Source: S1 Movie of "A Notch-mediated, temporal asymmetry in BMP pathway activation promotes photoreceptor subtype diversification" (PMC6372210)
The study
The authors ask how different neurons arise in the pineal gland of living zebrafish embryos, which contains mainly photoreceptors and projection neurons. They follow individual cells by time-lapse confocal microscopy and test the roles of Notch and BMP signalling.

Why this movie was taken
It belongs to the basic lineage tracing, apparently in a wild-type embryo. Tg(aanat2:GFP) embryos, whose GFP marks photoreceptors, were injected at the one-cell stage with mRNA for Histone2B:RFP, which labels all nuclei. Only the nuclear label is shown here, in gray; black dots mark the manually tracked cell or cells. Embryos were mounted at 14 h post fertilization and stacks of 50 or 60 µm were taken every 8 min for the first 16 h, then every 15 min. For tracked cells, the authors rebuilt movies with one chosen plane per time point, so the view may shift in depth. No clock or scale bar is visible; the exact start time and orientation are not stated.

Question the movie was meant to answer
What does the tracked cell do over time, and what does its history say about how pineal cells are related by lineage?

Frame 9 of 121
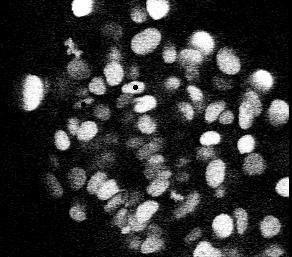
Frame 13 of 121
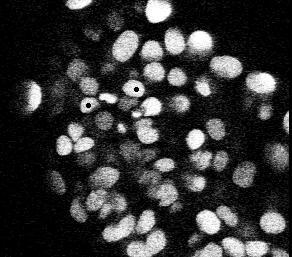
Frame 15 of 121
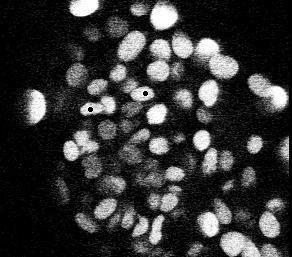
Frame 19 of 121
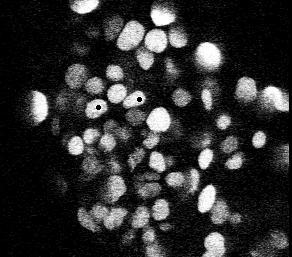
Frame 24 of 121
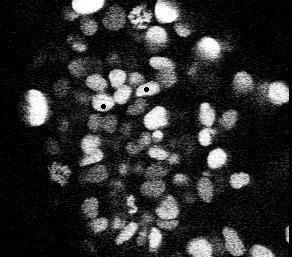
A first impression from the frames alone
The two untracked members of the foursome may be a second sister pair, born between the tracked sisters. Seen: a smooth bright nucleus sits just above the gap between the tracked sisters in frames 6 to 9, and a ragged bright chromatin bar occupies the gap in frame 11. In frames 13 to 15 a thin bright body there becomes a plump nucleus, and a second smooth nucleus strengthens just above it. By frames 18 to 25 these two lie one above the other between the sisters. Two similarly bright, often small nuclei appear in matching places in most displayed frames from 28 to 62, and two are the untracked members of the foursome in frames 69 to 102. Inference: the foursome would then be two sister pairs, born roughly an hour apart, interleaved rather than side by side, and with neither pair visibly dividing again. Their mothers could be sisters, making the four cells cousins. The notes describe the neighbour's division and the foursome but do not link them. The link is tentative because crowding in frames 36 to 59 and depth shifts leave gaps.

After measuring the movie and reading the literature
A likely second sister pair born between sisters
In one zebrafish pineal movie, a neighbouring cell divided in the gap between two newly separated sister cells about 70 minutes after their birth, and its two probable daughters stayed nearby in a group of four; whether the two pairs are related was not filmed.

Two limits come first. The claim needs full-depth tracking and a record before frame 1, and neither exists in this movie. Each frame is one chosen plane, and the plane shifts often. Everything below is one event in one embryo.

The tracked progenitor divides between frames 3 and 4, and its daughters move apart. A smooth nucleus just above the gap becomes a ragged bar of condensed chromatin in frames 11 and 12. In frame 13 a thin condensed daughter appears on the lower side and a faint partner on the upper side, with the midpoint close to the bar. The partner's site goes 37, 26, 91, 204 over frames 11 to 14. By chance, 1 to 10% of dark sites acquire a bright nucleus two frames later, depending on the tolerance. Against this, the partner's own frame-14 centre was partly covered by the bar in frame 11, so it fails the strictest version of the test, and it already looks rounder than its supposed sister. The divisions are 72 minutes apart.

The lower nucleus is followed the same way forward and backward in 71 of 71 frames. The upper agrees in 37 of 71: the forward run slips onto a grey neighbour at frames 51-52 and the round trip fails. The backward run stays with the nucleus seen by eye, and it is the only one of seven nearby tracks to end there. The linker is weak in this crowded tissue, with 3 of 13 nuclei passing a round trip, so the upper nucleus rests mainly on viewing each frame. Neither is seen dividing again. A close group of four is clear from about frame 64 to 102 and then loosens.

So a second sister pair is likely, about 0.7 for the whole claim, but not proven. That the pairs are cousins is unsupported. About half the neighbours are as bright, and a third neighbour was also in mitosis beside the tracked cell. Adjacent progenitors dividing close together in a compacting organ would suffice (inference).

Unmarked nuclei come between tracked sisters in 3 of 3 other movies, but a second pair born there is seen in 0 of 3. The paper's Fig 4 skips this interval, and it leaves open whether signalling runs between sisters or unrelated neighbours. Its final image hints that the likely upper neighbour lacks GFP. Separation of new sisters by a neighbour is already known in gut epithelium. What remains new is one case of a neighbour dividing in that gap.

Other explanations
A. UU is an older neighbour brought into view by a depth change, and the true second daughter is out of plane. For: depth changes are frequent; UU is already round in frame 14 while LU is still condensed; haze above the mother in frames 9-10; the strict dark-site test fails for UU. Against: mirror position about the bar, and chance appearance near a given dark site is about 1-10% by tolerance. About 20%.
B. Identity swaps later, so the foursome holds different cells. For: crowding; forward run swaps UU at 51-52; only 3 of 13 nuclei pass a round trip. Against: frame-by-frame viewing and the unique backward endpoint agree. About 10-15% for UU, 5% for LU.
C. The four are cousins. For: adjacency, divisions 72 min apart. Against: nothing excludes it, but no evidence selects these two mothers over the third dividing neighbour. About 20%, a guess.
D. The foursome is ordinary packing in a condensing organ. For: the gland compacts, a fifth nucleus lies beside the group, and it loosens after frame 103. Compatible with the main explanation and probably its cause.

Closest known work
PMC5702049 (opened, passages) is nearest: in intestinal organoids 70% of sisters remain neighbours and 30% separate after cytokinesis with a neighbouring cell between them, also seen in vivo. Same: a neighbour lies between new sisters. Left as new: in 1 pineal event the neighbour in the gap itself divides there and leaves two probable daughters.
PMC6372210 (source, opened, passages): same embryo and tracked pair; divisions that make photoreceptors give two photoreceptors or one and an undefined cell that does not divide again. The neighbouring pair is not described.
PMC7679139 and PMC7375831 (abstracts only, not opened): retinal progenitor divisions and pineal origin; no interleaved pairs in the abstracts.

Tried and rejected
Brightness as a clonal mark: 47% of neighbours equally bright. Summed bar intensity against daughter intensity: single plane and near saturation. Automatic linking as independent proof: 3 of 13 round trips pass, so it only supports the eye. Linking dotted T1 and T2: dots split the masks. Fates from Fig 4H: only the dotted two are secure. Death of LU after frame 103, suggested by bright specks: it may equally have left the plane.

